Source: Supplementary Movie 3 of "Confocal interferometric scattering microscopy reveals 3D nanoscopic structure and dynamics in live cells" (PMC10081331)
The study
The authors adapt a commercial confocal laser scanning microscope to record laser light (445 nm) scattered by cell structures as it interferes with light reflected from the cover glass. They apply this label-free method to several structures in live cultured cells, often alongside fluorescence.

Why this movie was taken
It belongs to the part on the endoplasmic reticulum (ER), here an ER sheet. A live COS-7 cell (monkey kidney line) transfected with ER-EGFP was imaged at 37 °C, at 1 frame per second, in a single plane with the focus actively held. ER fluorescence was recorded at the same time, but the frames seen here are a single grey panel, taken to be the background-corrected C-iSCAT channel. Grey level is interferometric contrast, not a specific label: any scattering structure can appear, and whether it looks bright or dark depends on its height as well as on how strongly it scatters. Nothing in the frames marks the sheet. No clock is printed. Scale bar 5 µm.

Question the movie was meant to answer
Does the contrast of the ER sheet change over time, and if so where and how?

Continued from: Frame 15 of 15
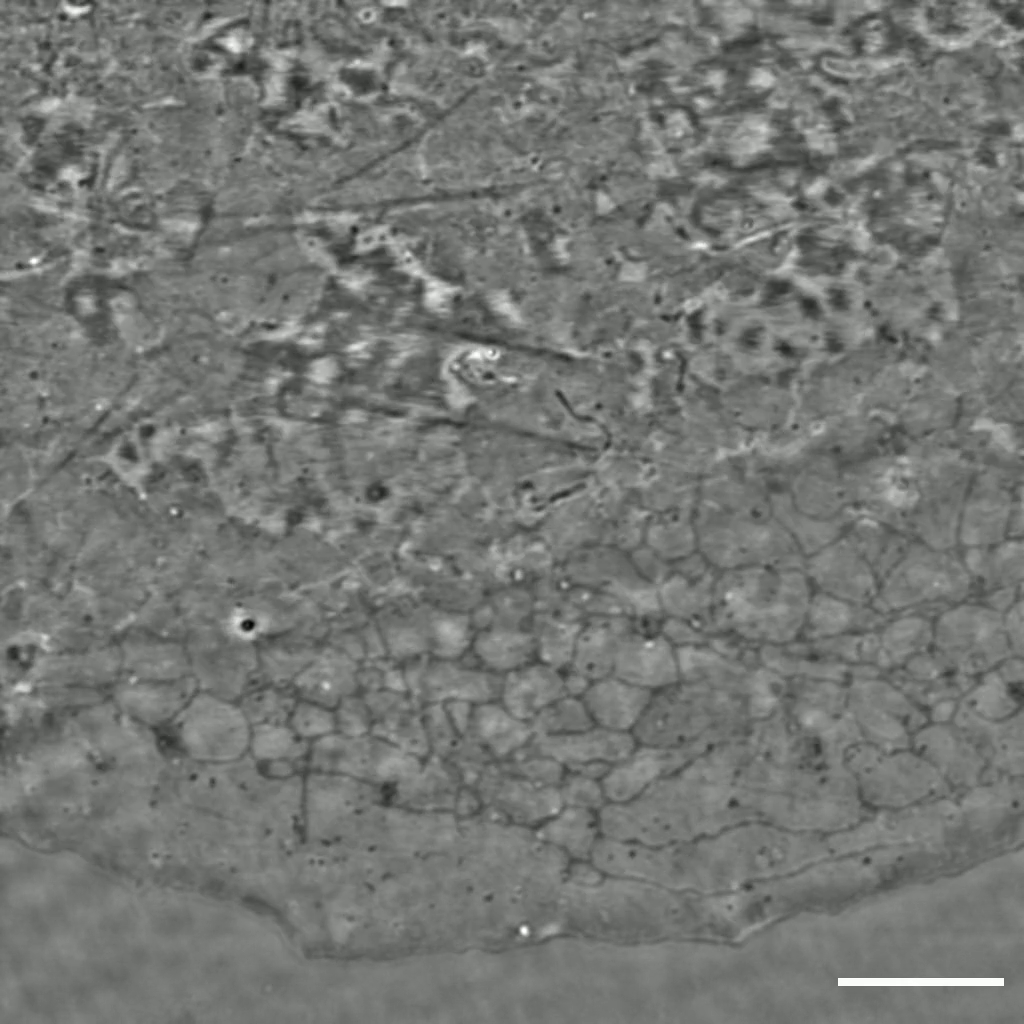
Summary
The ER in the thin lamella of this COS-7 cell forms a tubular web with three-way junctions. Toward the interior, it gives way to membranes whose contrast never settles. At 445 nm, height shifts of tens of nanometres can change or reverse contrast, so these membranes are probably undulating, driven by thermal agitation and by motor or cytoskeletal forces.

From the start (0 s) to the end (14 s), interior patches redraw within about a second but largely keep their territories. A bull's-eye between stress fibres is present at 0 s; its rim loosens, tightens by 4 s and re-forms at 8 s around a dark core that keeps its place, and the whole is lost by 12 s. Below the fibres, a straight-sided plateau is smoothest at 8 s, gains an elongated dark mark at 11–12 s, and has a scalloped border by 14 s. Of two round dark spots there, one persists throughout and the other fades by 10 s.

Peripheral tubules remodel more slowly. One small mesh collapses by 3 s, and some others round up, open or fade. A thread near the cell edge suddenly bows at 8 s and relaxes by 10 s, but the web survives. The stress fibres and most of the cell edge stay within about 0.1 µm, so stage drift cannot explain the flicker, and its confinement to territories makes focus drift unlikely.

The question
The movie answers this partly. Contrast clearly changes over time in the likeliest sheet region, the cell interior beside and between the stress fibres. There, bright and dark patches break up, form rings or reverse, with no steady trend. About an eighth of the active area reverses contrast each second, against about 1% in the web. Patterns there correlate about 0.5 after 1 s and 0.15 after 12 s; those of the web correlate 0.85 and 0.5. Frames 1, 5, 9, 11 and 15 show this, most plainly in the territory beyond the stress-fibre ends: spots in frame 5, a broad dark patch around a bright core in frame 9, its two-lobed remnant in frame 11 and spots again in frame 15. Adjacent smooth areas and the peripheral web change less, so the effect is regional. Whether these membranes are an ER sheet is not shown. The basal plasma membrane also fluctuates in height, mainly thermally, in other adherent cells (PMC10787898), and could give the same flicker. Only the matching ER-EGFP channel could begin to separate them.

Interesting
First, dark spots in the territory beyond the stress-fibre ends, typically about 1 µm apart, tend to recur at the same places. Over a third of the spots in frame 15 lie within about 0.3 µm of one in frame 5, against less than a tenth expected by chance, although the pattern between is redrawn. Membrane pinned at scattered attachments, or objects held there, would do this. Sheet holes are less likely: nanoholes in live COS-7 cells have a median width of 133 nm (PMC6314542), and these spots are about 0.6 µm wide. The recurrence is clear, but its cause is a guess. Faster imaging with ER and plasma-membrane markers, then ATP depletion or myosin inhibition, would test it.

Second, stress fibres are related to the flicker but do not simply fence it. The bull's-eye's territory ends at the long fibre, yet the other large territory flickers on both sides of that same fibre, and least beside the fibre itself. Actin or adhesions may clamp only the membrane next to them. I am moderately sure of the pattern and less sure of the mechanism. Labelled actin and paxillin, and laser cutting of single fibres, would show whether the flicker spreads.

Third, the thread near the cell edge lengthens from about 4.8 to 5.4 µm within one second (frame 9), just after a brief hairpin at its inner end opens, and is back to about 4.9 µm by frame 11. A tubule under tension would recoil this way after a pull or after taking up slack. I am fairly sure of the movement, not of its driver. ER and microtubule labels, with nocodazole, could separate tension from motor pulling.

